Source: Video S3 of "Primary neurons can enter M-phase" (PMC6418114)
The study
The authors push mouse hippocampal neurons, grown in culture for 15 days before transfection, to re-enter the cell cycle. They express t1EK2 (truncated Cyclin E fused to Cdk2), interfere with checkpoint signalling, and ask how far the cells progress.

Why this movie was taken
To follow single living neurons after release of the G2 checkpoint. Two panels, left and right, each show a neuron expressing t1EK2, p53DN (dominant negative p53, to prevent apoptosis), RFP and H2B-EGFP. RFP (red) shows cell body and process shape; H2B-EGFP (green, yellow where it overlaps red) labels chromatin. At 1.5 days after transfection, neurons received MG132 (10 µM, proteasome inhibitor that blocks anaphase onset) and, 1 h later, MK1775 (900 nM, Wee1 inhibitor). Widefield fluorescence, 20x objective, one image every 30 min, played at 1 image per second; printed clock 0 to 360 min. No scale bar is visible. The paper does not explain the vertical band below each cell.

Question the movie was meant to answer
Under this treatment, does the chromatin or the shape of each neuron change over time, and do the two neurons behave alike?

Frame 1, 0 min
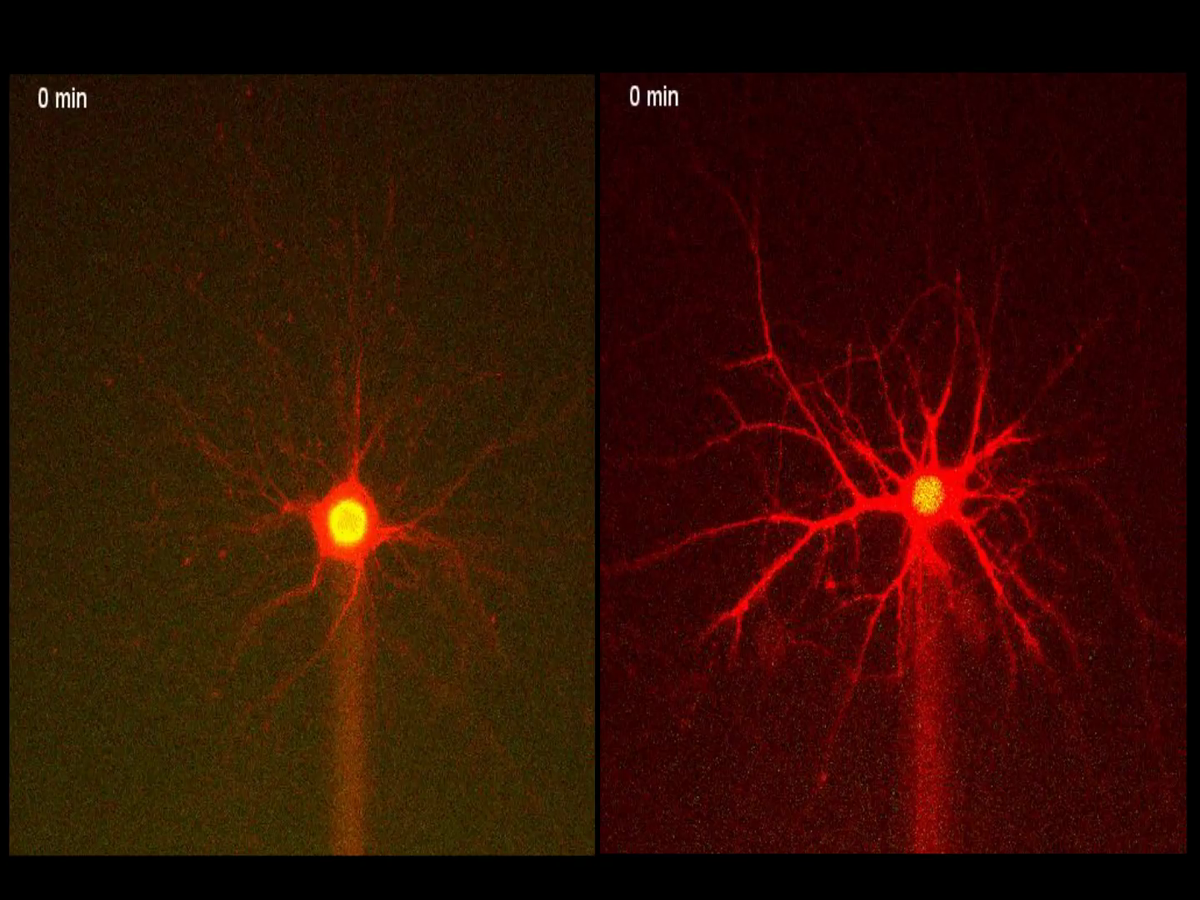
Both cells are mature hippocampal neurons, which normally stay out of the cell cycle for life with Cdk activity held low. Here t1EK2 supplies the Cyclin E-Cdk2 activity that pushes cells out of G1 and into DNA replication, while p53DN blunts the apoptosis that such forced re-entry can trigger. In dividing cells, Wee1 then holds the G2 checkpoint by phosphorylating and inhibiting Cdk1. MK1775 removes that brake, and MG132 should stop cyclin B and securin from being degraded, so any neuron entering mitosis ought to be trapped before anaphase. The test is whether a postmitotic neuron still has enough mitotic machinery, such as Cdk1-cyclin B and condensins, to condense its chromosomes and remodel its cytoskeleton.

At clock zero, both neurons look like interphase cells. H2B-EGFP fills a single, compact, rounded nucleus in each, with no condensed chromosomes resolved, although DNA content, and so G1 versus G2, cannot be read from this. RFP shows branched processes still joined to each soma, thick and extensive in the right neuron, fainter in the left, where expression is probably lower or the processes thinner. The straight band below each soma is probably detector smear, not an axon.

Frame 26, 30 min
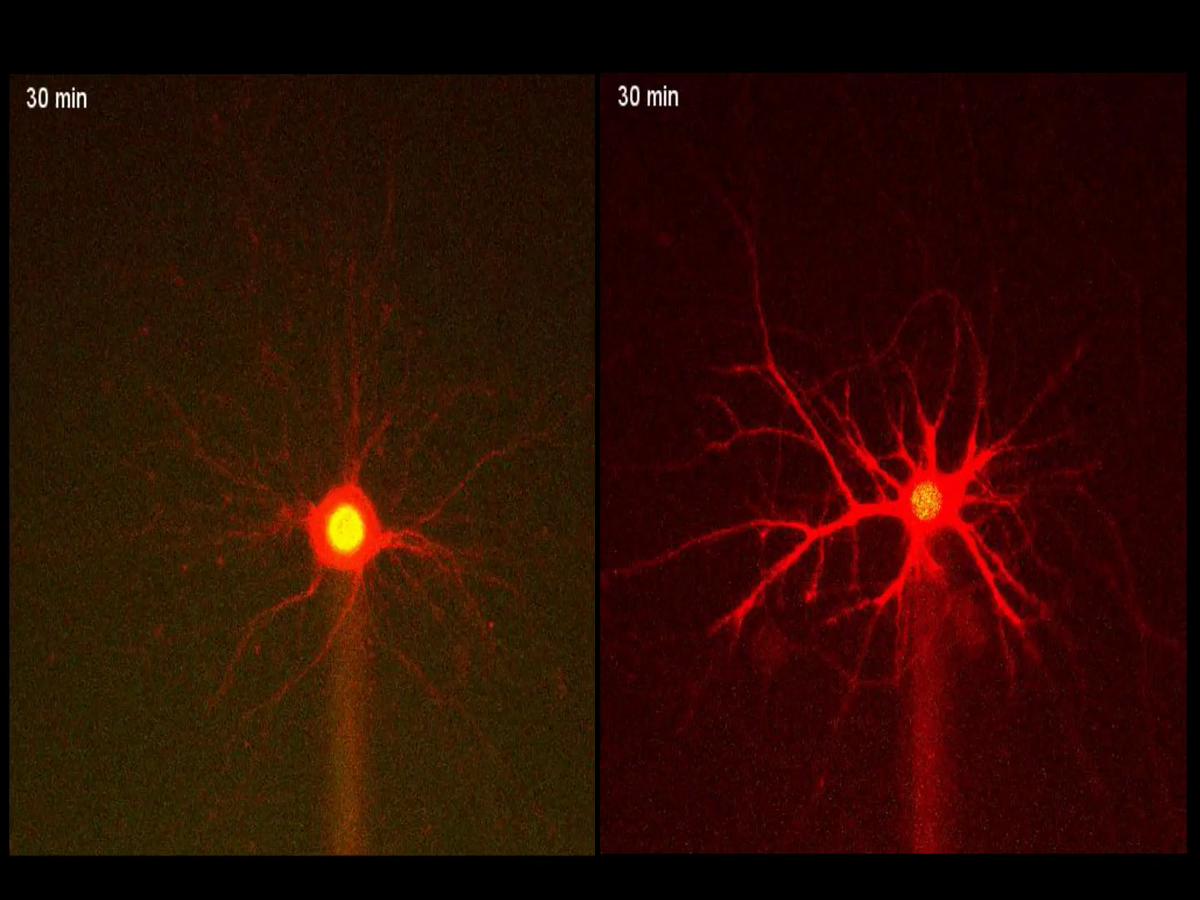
Neither neuron has visibly entered mitosis. In both, H2B-EGFP still marks one compact nucleus with no resolved chromosomes, so if Wee1 inhibition is already freeing Cdk1, its activity has probably not reached the level needed for obvious condensation. The fine speckle in the right nucleus was there at 0 min and could be noise, so it is not evidence of prophase.

The right neuron's cytoplasm may be shifting first. The dendrites rising from the soma have become thicker and richer in RFP at their bases, while their arms farther out have faded, one of them by more than half. Cytoplasm is probably drawing inward as the cytoskeleton begins to remodel, as it does in the early rounding of dividing cells. Focus or display scaling may exaggerate the fading, since the whole panel, nucleus included, is dimmer; neither would brighten the bases at the same moment. The main arbor remains attached.

The left soma covers about a tenth more area and its nucleus is slightly more oval, but it keeps its angular outline and its processes, so this is not rounding.

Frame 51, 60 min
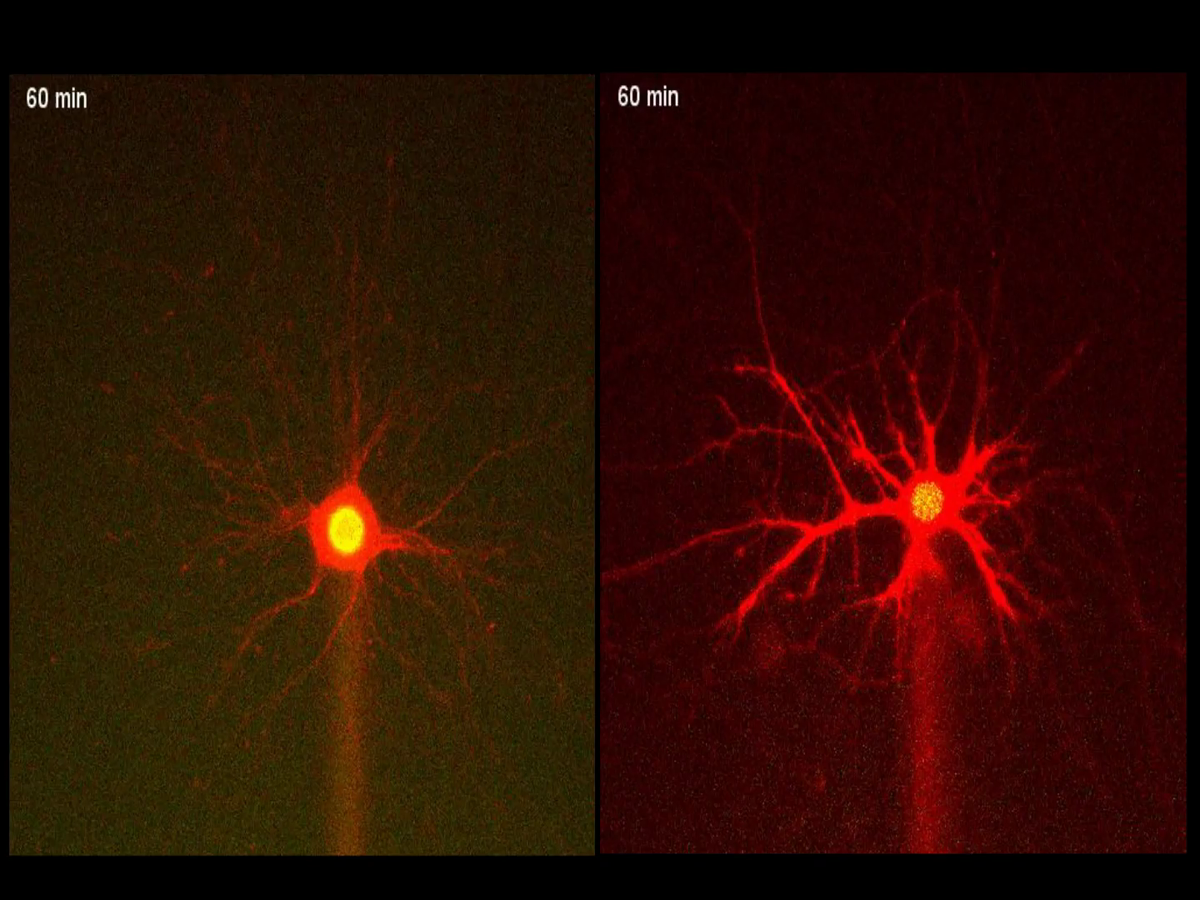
Neither neuron has visibly entered mitosis: H2B-EGFP still fills one rounded nucleus in each, with no separate chromosomes and no spread of label into the soma. The right nucleus has the same size and nearly the same brightness as at 0 min, so its dimness at 30 min was not biology, and its coarse speckle is too close to image noise to call condensation. Cdk1 activity may still be below the threshold for prophase, or the chromatin may be slow to respond.

The right neuron's arbor is changing before its nucleus. The bases of several dendrites around the soma are thick and full of RFP, whereas the arms above the soma are still faint and the lower dendrites look shorter, and a swelling stands out on one dendrite above the soma. This fits local cytoskeletal remodelling, with cytoplasm pooling near the soma as distal branches empty; Cdk activity, proteasome block or imaging stress could each contribute, and focus could exaggerate the loss in the lower branches.

The left neuron keeps its processes and its angular soma, which is still slightly larger than at 0 min and no rounder.

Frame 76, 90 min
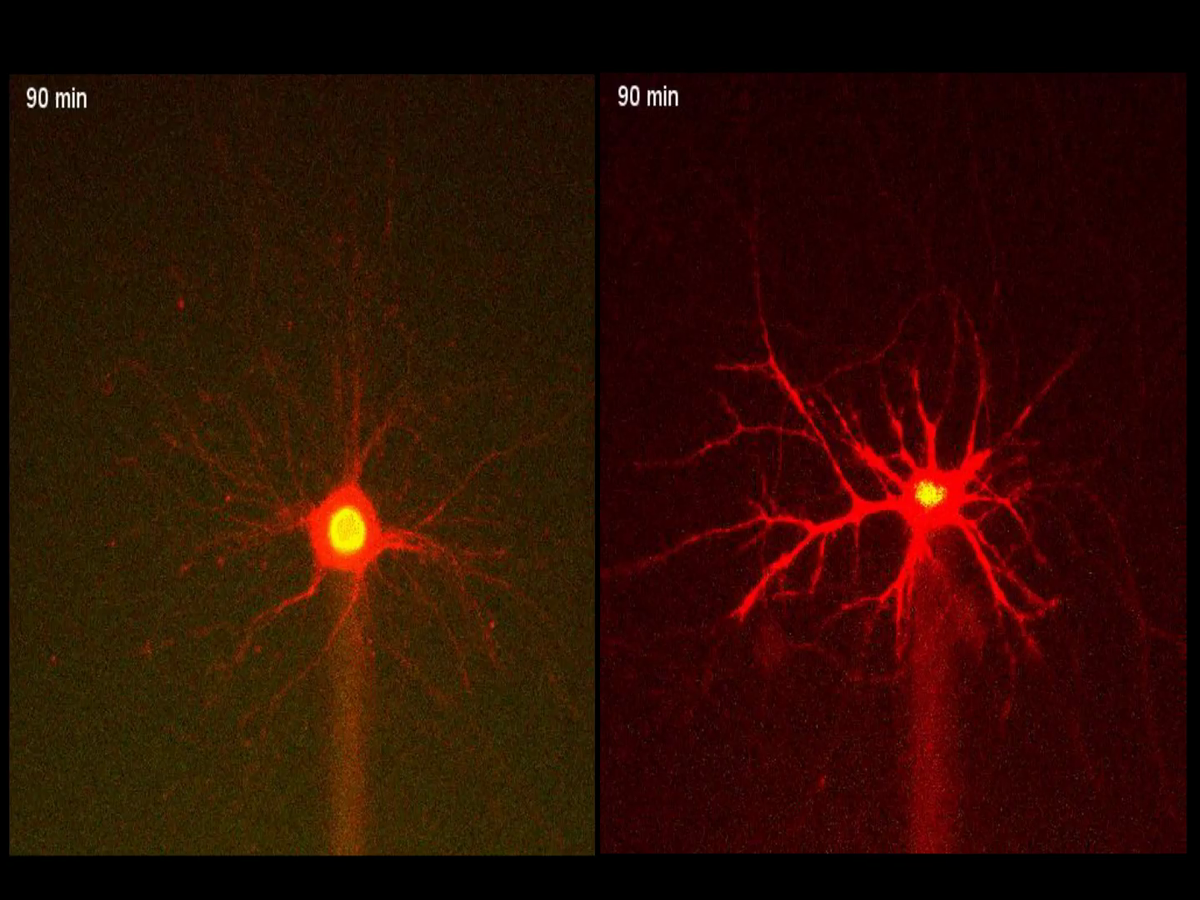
The right neuron's chromatin now seems to be condensing, which would be the first sign of mitotic entry. Within one 30 min interval, H2B-EGFP went from a round, evenly filled nucleus to a clump covering roughly half to two-thirds of its area and about a third brighter at its peak, with an uneven edge and little loss of total signal. The histone has therefore been packed tighter. In dividing cells this happens when freed Cdk1-cyclin B activates condensins and dismantles the lamina, so chromosomes are no longer held in a smooth envelope. The neuron may be in late prophase or prometaphase, although envelope breakdown is not directly visible and single chromosomes are not resolved. Apoptotic shrinkage could look similar, but the soma shows no blebbing.

The dendrites are altering alongside the chromatin. One slender dendrite above the soma has become a string of beads, and the arms above the soma stay faint. The fine branches below the soma are clear again, so their apparent shortening at 60 min was probably focus. The soma has not rounded.

The left neuron keeps a smooth, oval nucleus and its arbor, so the two cells now differ, perhaps in cell-cycle stage or Cdk1-cyclin B level.

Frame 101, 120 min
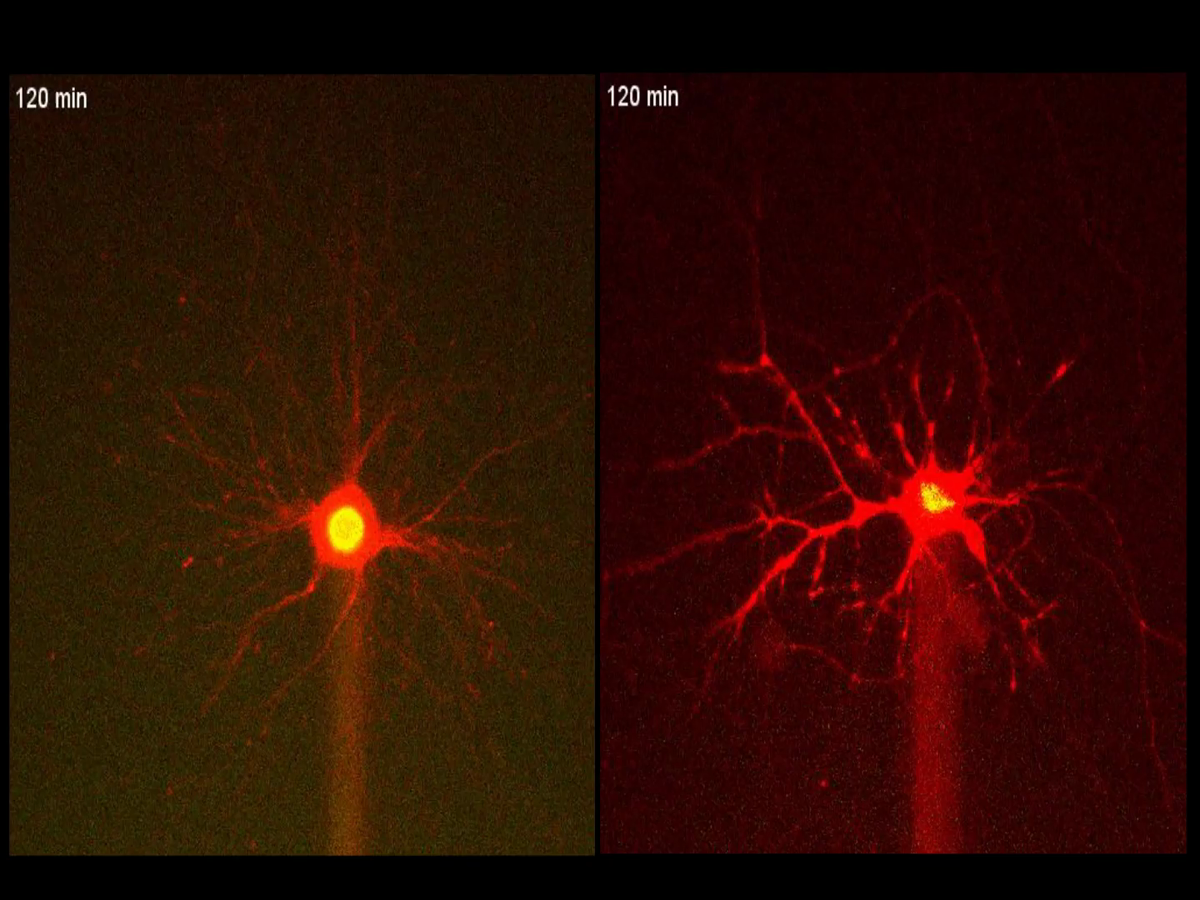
The right neuron is now reshaping its cytoplasm as well as its chromatin. Its H2B-EGFP mass has gone from roughly round to an angular wedge, hard to reconcile with an intact round nucleus and consistent with prometaphase chromosomes pulled or pushed about after envelope breakdown. No metaphase plate or separating chromosome masses are resolved.

Its dendrites have thinned, and several above and below the soma are now strings of RFP-filled swellings joined by faint or invisible stretches. The soma looks fuller, and the base of one lower dendrite has swollen into a wedge. Cytoplasm is probably draining toward the soma and pooling in beads as dendritic microtubules weaken; in dividing cells, Cdk1 destabilizes interphase microtubules this way. Beading also occurs in injured neurons, so proteasome block or early degeneration remains possible. Focus alone would not explain sharp beads beside lost segments.

The left neuron keeps its smooth oval nucleus and arbor, so the two cells diverge further.

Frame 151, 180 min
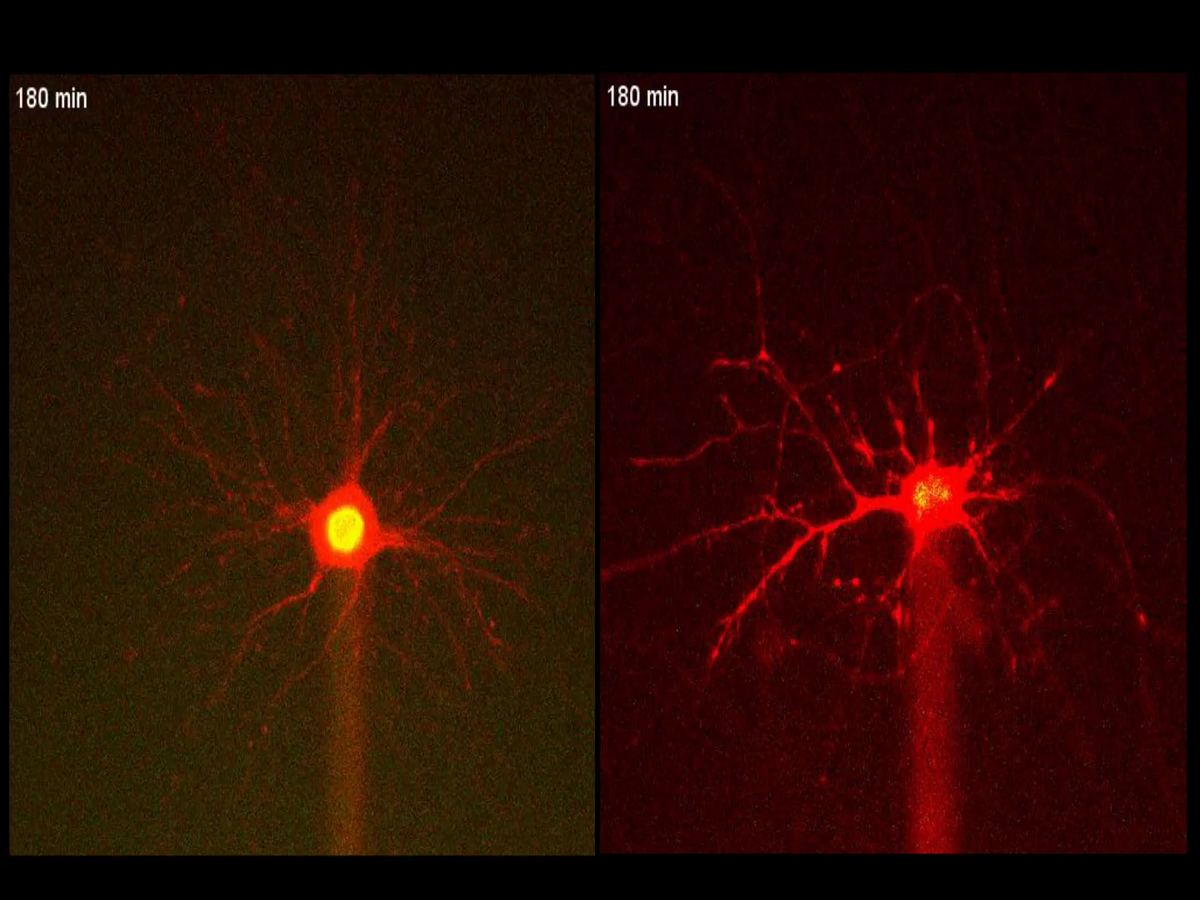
The right neuron's chromatin is loosening from one compact clump into a wider, ragged cluster within the soma. The dense H2B-EGFP wedge became rounder by 150 min and by 180 min is dimmer and patchy, with gaps and no smooth nuclear border. This suggests prometaphase chromosomes scattered in the cytoplasm after envelope breakdown, perhaps because the neuron cannot build a spindle that gathers them into a plate. No plate forms and no two masses separate; the latter fits the MG132 block. Partial decondensation, or chromatin leaving focus, could also dim and break up the signal, and individual chromosomes remain unresolved.

The arbor keeps emptying, unevenly. The lower dendrite whose base had swollen at 120 min lost that swelling by 150 min, and its shaft beyond the base has faded to a faint thread, so a once thick dendrite has given up most of its cytoplasm within an hour. A thin branch below the soma is reduced to round beads. The large dendrite on the opposite side of the soma stays thick and continuous. The soma remains somewhat enlarged but has not rounded up.

The left neuron keeps its compact oval nucleus and its arbor, with no sign of mitotic entry.

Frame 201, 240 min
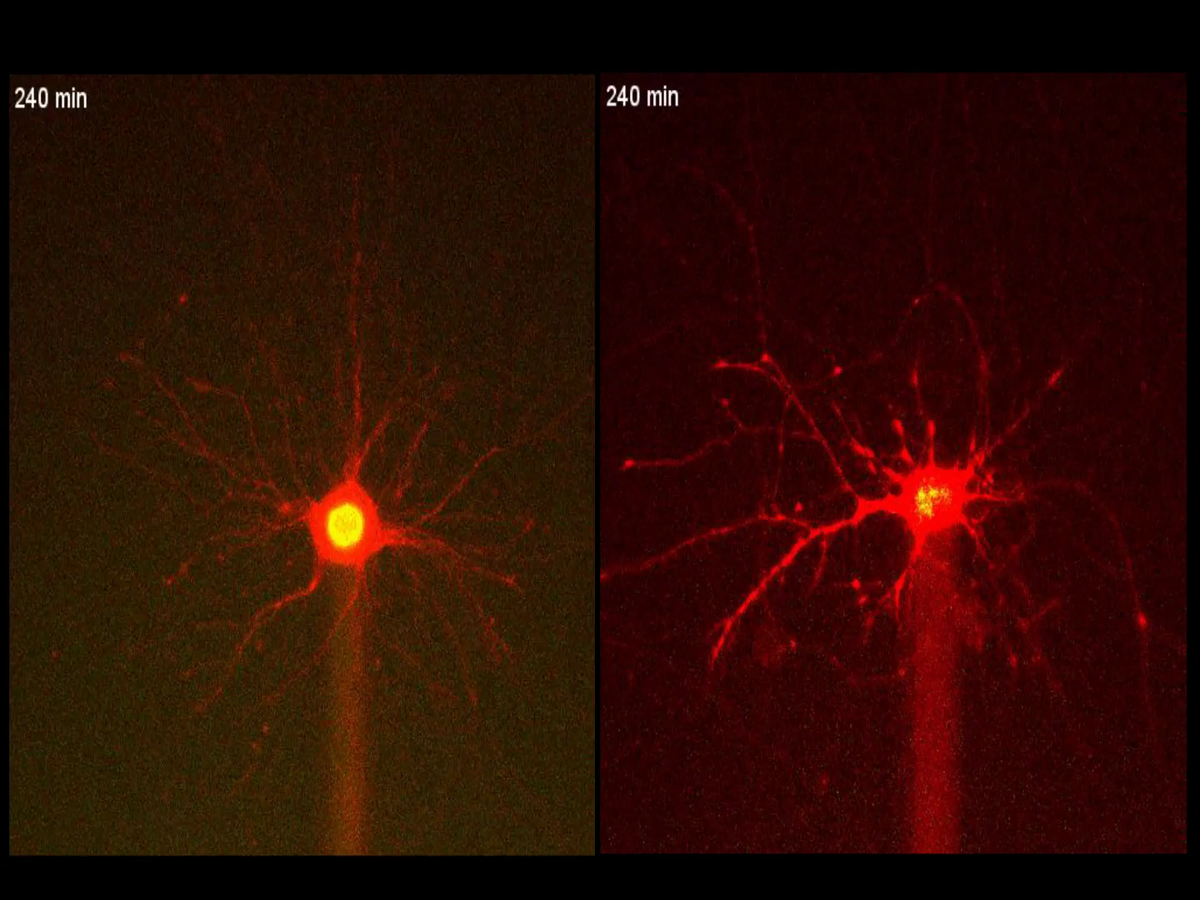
The right neuron seems to be held in a prometaphase-like state, its chromatin still condensed and shifting but never ordered. At 180 min the H2B-EGFP was dim and patchy; since then it has gathered into brighter, uneven clumps, heaviest on one side of the soma with a looser patch beside them. No smooth round nucleus re-forms, which weakens the partial decondensation I allowed for at 180 min. The two patches are unequal and not cleanly apart, so this is not anaphase. MG132 accounts for the missing separation, but dividing cells under a proteasome block still align their chromosomes (PMC3149067). The missing plate may mean that the neuron lacks a working spindle, or that Wee1 inhibition forced it into mitosis too early: most HeLa cells released from G1/S into MK1775 never aligned their chromosomes (PMC5650293). Slow chromatin collapse in a dying cell remains possible.

Its dendrites are not all failing. The lower dendrite is now a faint thread and the bead row below the soma has lost members, yet two distal branches end in bulbs that have moved outward since 180 min, more like growing tips than retraction bulbs. The large dendrite opposite the faded one holds.

The left neuron keeps its smooth nucleus and arbor.

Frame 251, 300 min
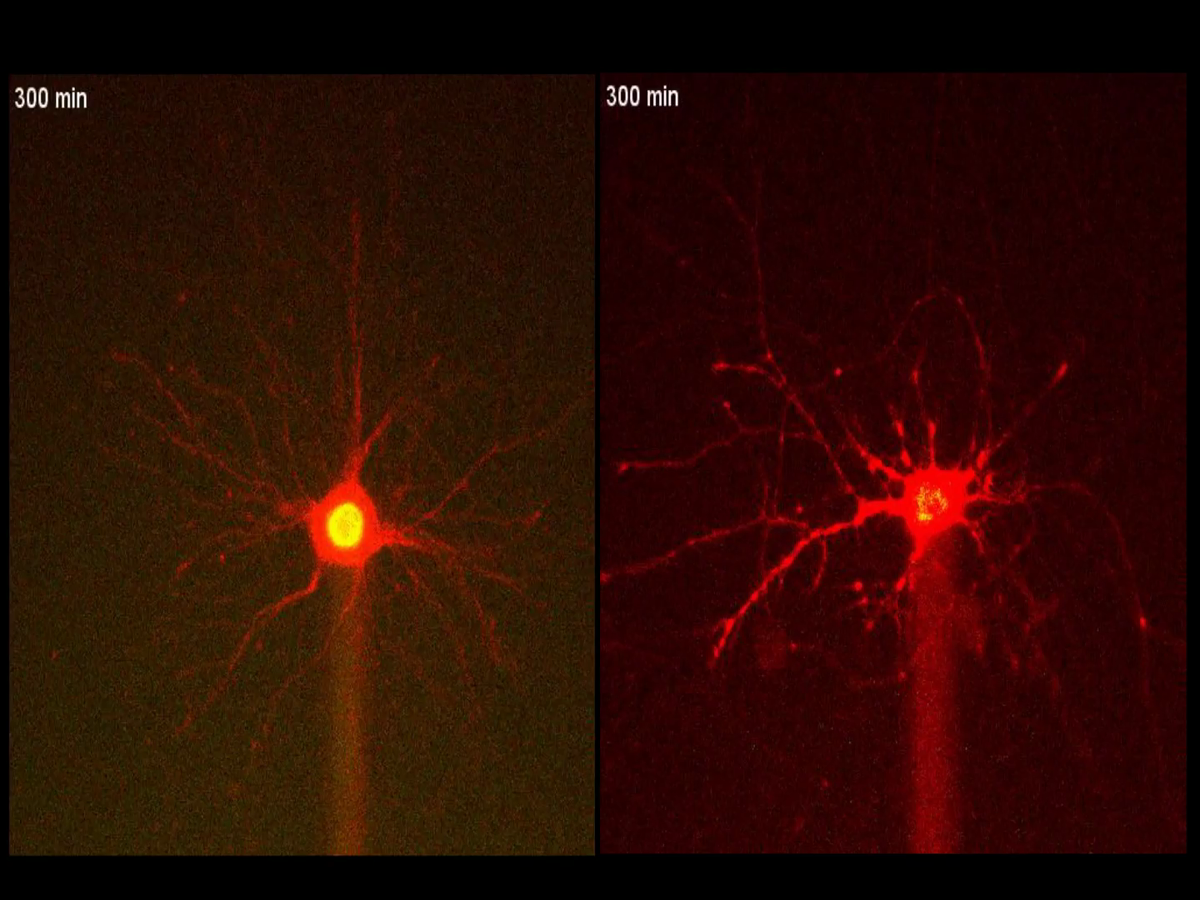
The right neuron still appears stuck in a disordered, prometaphase-like state, with its chromatin moving but not aligning or separating. The lopsided H2B-EGFP clumps spread into several patches by 270 min, and by 300 min they form a dimmer, broken ring around a darker centre. Chromosomes form such a ring around the early spindle in the prometaphase rosette of dividing cells (PMC5832872), and also around a monopolar spindle, so some microtubule organization may exist. Chromatin pressed against a persisting nuclear envelope, including early apoptotic condensation, could look similar, and neither spindle nor envelope is labelled. Focus may explain part of the dimming.

The arbor is changing less than before. The small forked branch below the soma persists as faint threads between a few fixed beads, and the large dendrite on the opposite side from the wasted one stays continuous. The two bulb-tipped distal branches have pushed a little farther from the soma since 240 min, so at least some dendrite tips can still extend while dendrites near the soma stay thinned.

The left neuron keeps its smooth, oval nucleus and arbor, so the same drugs have still not visibly pushed it into mitosis.

